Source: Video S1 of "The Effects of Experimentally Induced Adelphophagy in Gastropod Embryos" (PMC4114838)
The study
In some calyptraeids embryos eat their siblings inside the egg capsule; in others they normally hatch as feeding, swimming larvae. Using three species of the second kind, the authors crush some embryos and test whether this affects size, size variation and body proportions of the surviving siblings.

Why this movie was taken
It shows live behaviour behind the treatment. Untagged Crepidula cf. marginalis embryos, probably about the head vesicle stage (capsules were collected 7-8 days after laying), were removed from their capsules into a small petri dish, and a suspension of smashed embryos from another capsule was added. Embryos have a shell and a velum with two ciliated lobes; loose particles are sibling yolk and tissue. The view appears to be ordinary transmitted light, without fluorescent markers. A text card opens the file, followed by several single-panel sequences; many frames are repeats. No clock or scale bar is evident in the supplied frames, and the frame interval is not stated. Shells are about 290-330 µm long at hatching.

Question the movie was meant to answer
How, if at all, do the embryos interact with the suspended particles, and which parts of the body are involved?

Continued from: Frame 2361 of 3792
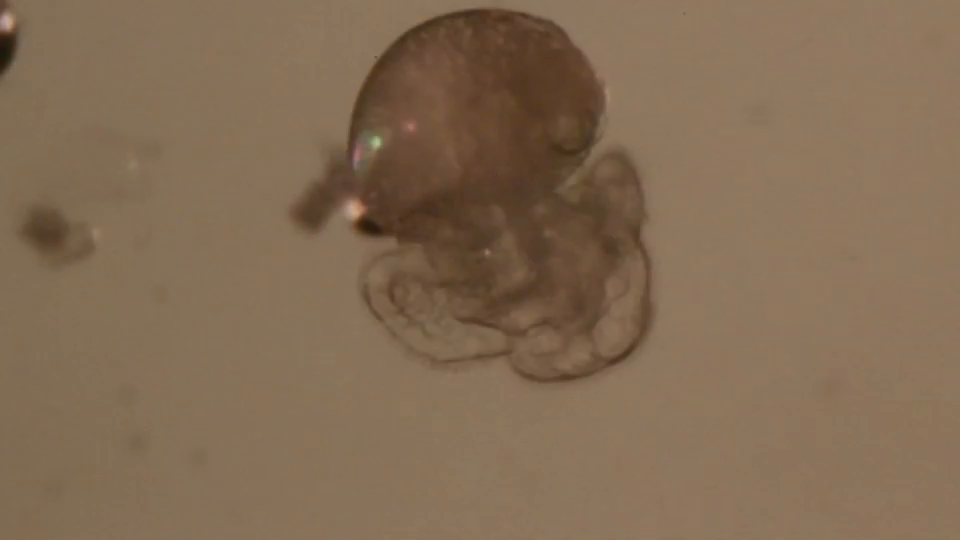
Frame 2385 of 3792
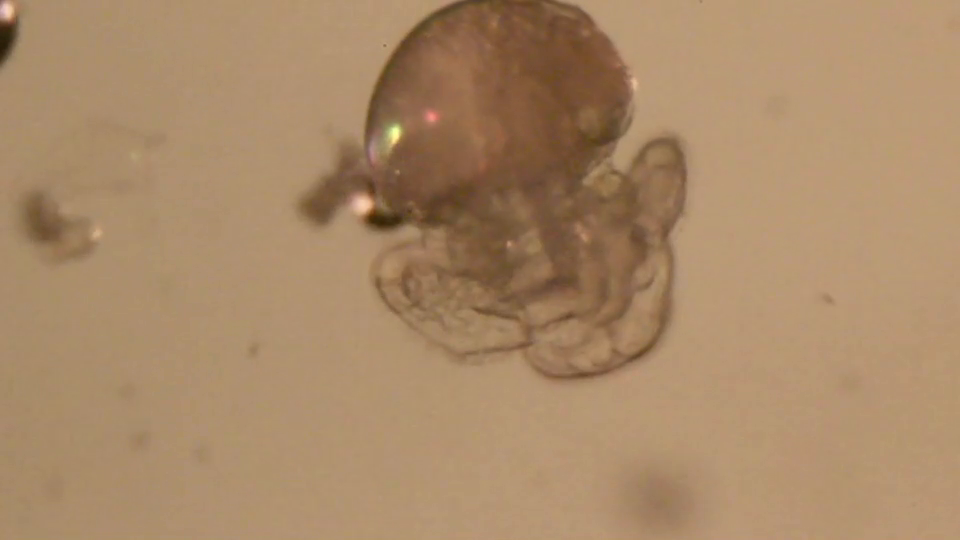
The embryo is drawing water in from several sides, consistent with a feeding current. A large, out-of-focus mass of sibling material ahead of the velum moves steadily nearer in three views. In the last two, smaller particles on either side also move inward, while settled debris stays put. If each is the same particle, uniform dish drift could not make them converge, but water pulled toward beating velar cilia could. The large mass is blurred, so it probably lies above or below the velum and may pass without contact. No capture falls in these few views.

The dark gap joins separate clips, so the far velar lobe's change from folded to extended, which exposes the yellowish body at the shell margin again, cannot be timed or called a response to these particles. A dark spot remains at the base of that lobe despite the new posture, as expected of a fixed eyespot or fold. No swallowing is visible.

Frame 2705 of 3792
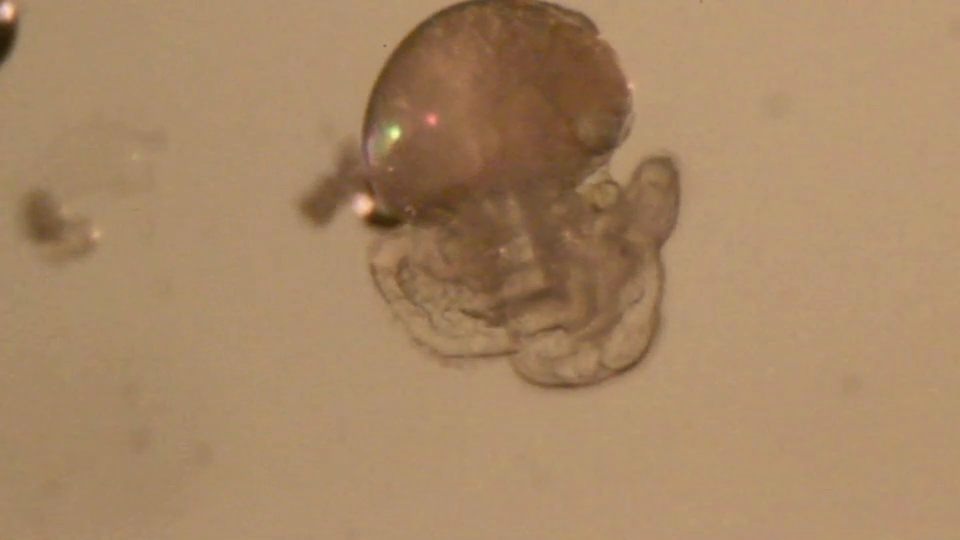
The embryo catches a second particle at true speed, this time at the outermost part of the velar lobe beside the fragment-bearing shell edge. A dark particle shoots in from open water off that side, and in the next view a dark spot sits at the lobe's outer end. The spot then travels the whole inner line of the lobe, steadily and without being shed, and merges with the dark tissue at the mouth late in the interval. This is the longest passage along the lobe so far, so the groove can carry food from its far tip to the mouth.

The large blurred fragment is not captured. It crosses the water ahead of both lobes, well clear of the ciliary margin, then slows, blurs and fades beyond the catching lobe. It was probably out of the current's reach or out of its plane. Settled debris stays put.

The body rocks gently and the far velar lobe settles slightly lower, uncovering the yellowish body at the shell margin. The spot at that lobe's base fades in and out of distinctness with tilt or focus. The piece cannot be followed beyond the mouth edge, so swallowing remains undemonstrated.

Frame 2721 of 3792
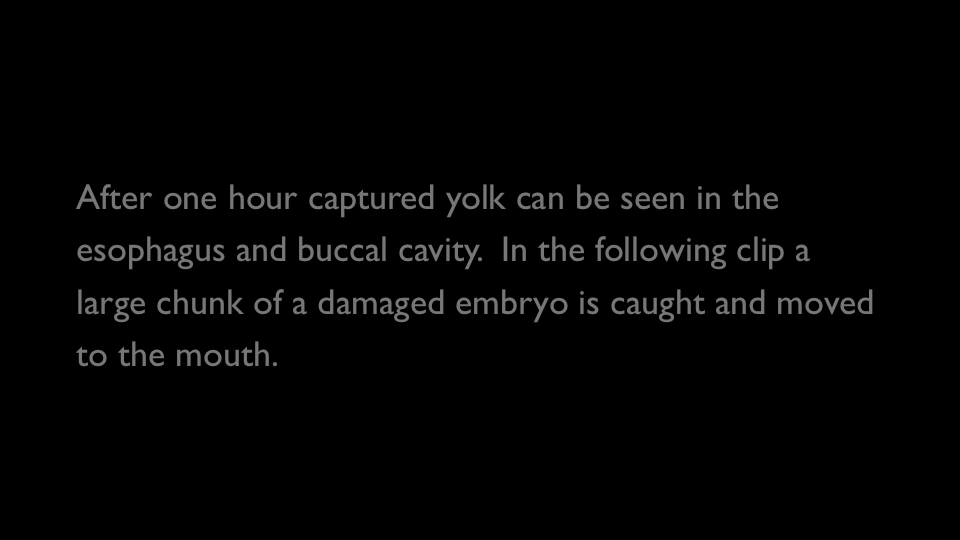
The embryo is out of view, so this interval adds no observed feeding; the last sequence ended with its velum spread and no visible swallowing. The authors' card says that after one hour captured yolk can be seen in the oesophagus and buccal cavity, and that a large chunk will next be caught and moved to the mouth.

Those are good places to check. Yolk should stand out in the translucent head, whereas my earlier concern about dense midgut hiding a meal still holds. The last clear view offers a tentative baseline: a pale strip running from between the lobes toward the shell, possibly the oesophagus. Dark material there later would suggest ingestion, though tilt or a different animal could change its look.

A large chunk is also a different test. In other veligers the food groove carries small particles, so a large piece would probably need direct handling by velar or oral cilia, perhaps with the foot. Reaching the mouth would still not prove swallowing.

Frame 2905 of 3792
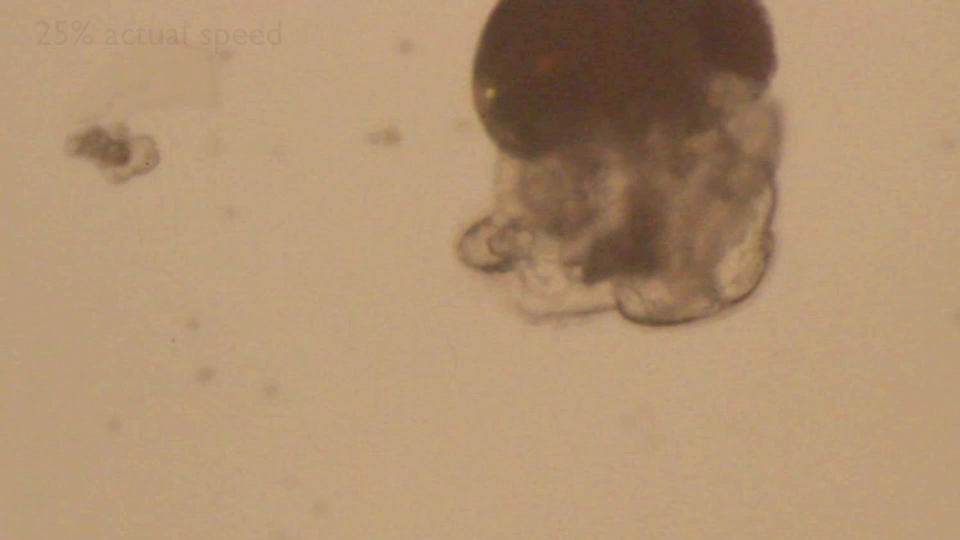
The embryo has probably swallowed sibling yolk by now, the first evidence here that points past capture to ingestion. A dense mass fills the middle of the translucent head, and a narrower dark column runs from it toward the shell. That shape and place fit a packed buccal cavity opening into the oesophagus, as the authors' card says for one hour of exposure. In other veligers, cilia lining the oesophagus carry food to the stomach, so a filled column would mean the foregut can accept and hold food before hatching. The earlier sequence showed a pale strip in roughly this region, but the body is turned differently and may be another animal, so the embryo's own dense tissue seen end-on remains possible.

The velum is still out of the shell, with the margin of the nearer lobe curled inward. A ragged fragment, its dark yolk attached to a clear bleb, lies well off to one side. It resembles in shape and position the settled fragment seen before, so this is probably the same spot in the dish, and the chunk to be caught has not clearly come into view.

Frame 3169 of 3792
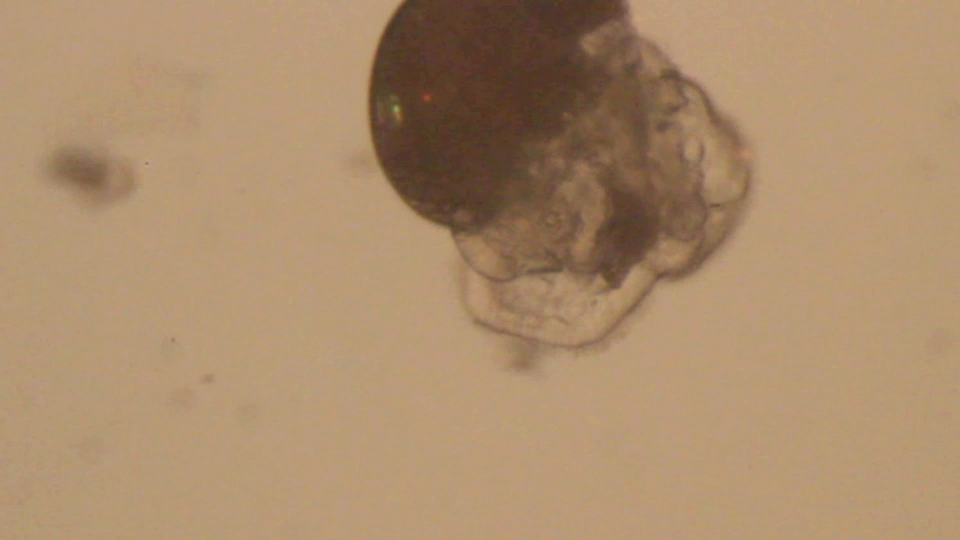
The embryo is pulling in a large piece of sibling tissue with its velar current, and the piece reaches the ciliary fringe. The chunk the authors mark enters ahead of the velum, is held on screen with the arrow, then moves steadily to the outer edge of the nearer lobe, while the ragged fragment off to the side stays put. Earlier catches were specks; this piece is much larger, too broad to fit easily in the groove that carried them. Drift could still contribute, and the blurred piece may lie above or below the lobe, so contact at this moment is not certain. The views around the arrow are a hold and give no speed.

Before this, the embryo pivots and the lobe's curled margin opens into a broad, rounded sheet, through muscle relaxation or body tilt, exposing more ciliated edge.

The dense mass in the head turns with the body, its ragged front end in the cleft between the lobes. This fits yolk packed in the mouth and foregut better than a chance overlap, though swallowing itself has not been seen.

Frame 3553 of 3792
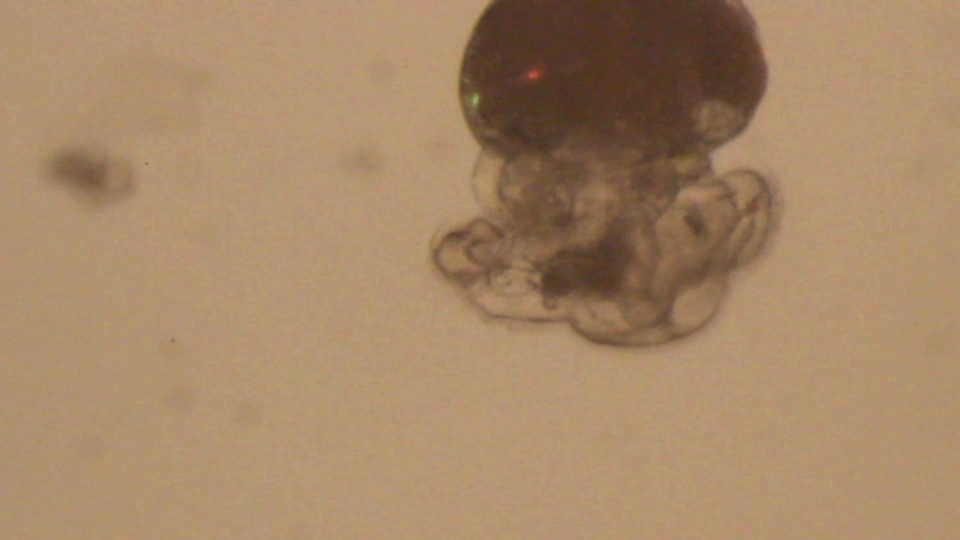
The embryo catches the chunk, and its velar lobe contracts around the place of contact. The piece slides along the lobe's edge and lodges at its outer corner. Only then does the margin hook inward there, and a dark patch appears inside the corner. The order, contact first and folding second, fits velar muscle triggered by touch and pulling the thin, fluid-filled lobe in around the piece; folding tissue also darkens, so not all of the patch need be yolk. The broad sheet then rolls slowly into a tight knob, while the ragged fragment off to the side stays put.

As the knob tightens, dark tissue briefly bridges the short gap between it and the mass in the mouth region. The embryo then swings its shell round behind the head and spreads the far lobe. The knob ends paler inside, while the mass reaches farther toward it with a new blunt tip. This fits the chunk being passed inward, probably by cilia aided by the fold, but rotation could also expose yolk already packed there. The last step is hidden by the folded lobe, so delivery to the mouth is likely and swallowing remains unseen.

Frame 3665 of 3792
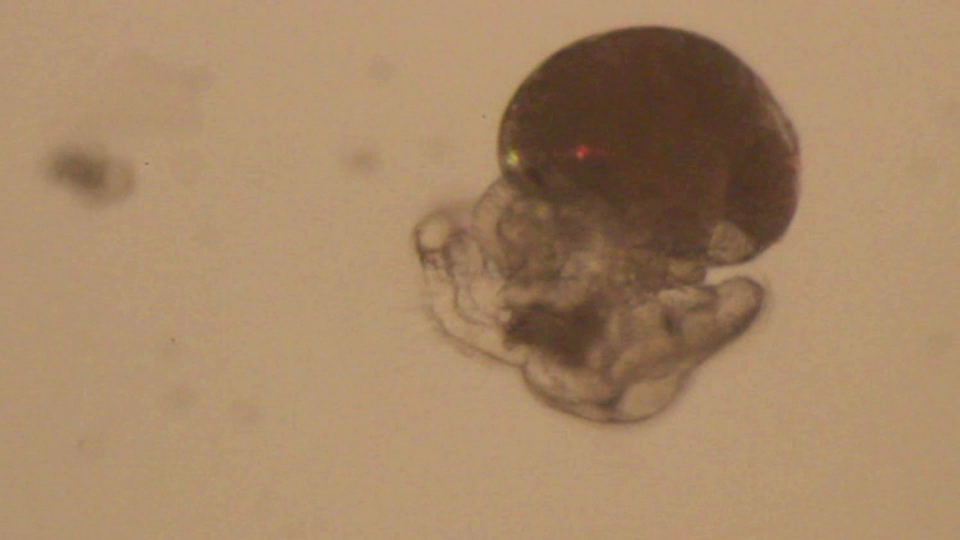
The embryo is probably swimming again while it holds its catch. The whole animal advances head first, velum leading, while the ragged fragment and other settled debris stay put, and it slows almost to a stop by the end. A backward ciliary stroke would give this motion, though the beat is unresolved and muscle recoil could add to it.

The velar lobe that curled up at the capture is relaxing: its tight knob slowly opens into a longer, upturned margin, and fine cilia show again along its outer edge. That exposes the collecting edge once more. The opposite lobe narrows into a smooth finger, through contraction or tilt.

The opening lobe is clear inside and no chunk is shed into the water, which strengthens the case for inward delivery. The dark mass keeps its place between the lobes with a ragged front, neither clearly shrinking nor moving toward the shell. The chunk has therefore probably joined material packed at the mouth, but its passage into the oesophagus is still unseen.

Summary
The embryo combines a ciliated velum, a mouth and a muscular body while its gut is probably still full of maternal yolk. In frames 625-2066, at a quarter of true speed, its ciliary fringe moves continually and three marked particles are caught by one velar lobe. Each comes in from open water, meets the fringe (918, about 1331-1338, 1800), reappears inside the lobe, and creeps along one line, probably the food groove, to the edge of the mouth. The creep is more than ten times slower than the approach. Two more captures follow at true speed (2234-2353 and 2486-2661). Particles passing wider are swept past, and a large blurred mass is not caught (2385-2556). The far velar lobe contracts and extends independently.

After a stated hour of exposure, a dense mass fills the mouth region, with a column toward the shell (2905). A large piece then lodges at the outer corner of one lobe (3172-3186), which folds in around it and rolls up (by 3553). The mass extends toward the lobe, which reopens clear while the animal advances (by 3665). The same settled fragment lies nearby throughout, so this is probably one embryo before and after. Frame numbers cannot be converted to seconds.

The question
The movie answers most of it. The embryo meets suspended sibling tissue with its velum. Beating velar cilia draw particles in, the fringe catches those within reach, and the lobe carries them inward to the mouth; five small captures show this path (best at 897-1170, 1786-1968 and 2486-2661). A large piece also involves muscular folding of the lobe (3172-3553). The head is translucent between the lobes at 1073 and 2705 but holds a dark mass at 2905-3665, which supports ingestion at least into the buccal cavity and probably the oesophagus. Single ciliary strokes, swallowing and arrival in the stomach are not resolved, and no part played by the foot is seen. Embryos of the cannibalistic Crepidula coquimbensis instead engulf whole siblings with an elastic mouth before the velum forms (PMC3689673); here the larval feeding apparatus does the work.

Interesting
1. The velar lobe folds after the large piece makes contact, then reopens (3172-3665), whereas small pieces are carried without folding. Velar muscle may help handle pieces too large for the food groove. Moderately confident; touch could also trigger a defensive contraction. High-speed video with yolk and inert beads of equal size, with and without muscle relaxant, could separate these.

2. Particles travel quickly to the fringe but slowly along the groove, and some pause near the mouth (1422-1521, 1842-1890); the later mouth-region mass shows no clear movement toward the shell. Capture may outpace swallowing, or the foregut may store food before digestion is ready. Moderately confident in the pauses, less in their cause. Fluorescently labelled yolk followed for hours, then gut sections, would show transport and digestion.

3. The tissue inside the shell looks much darker at 3665 than at 1073 or 2705. Sibling yolk could have filled the midgut, but orientation, illumination or a different individual could explain it. Low confidence. Fixed-exposure imaging of identified embryos in the same orientation, with unfed controls, would test this.

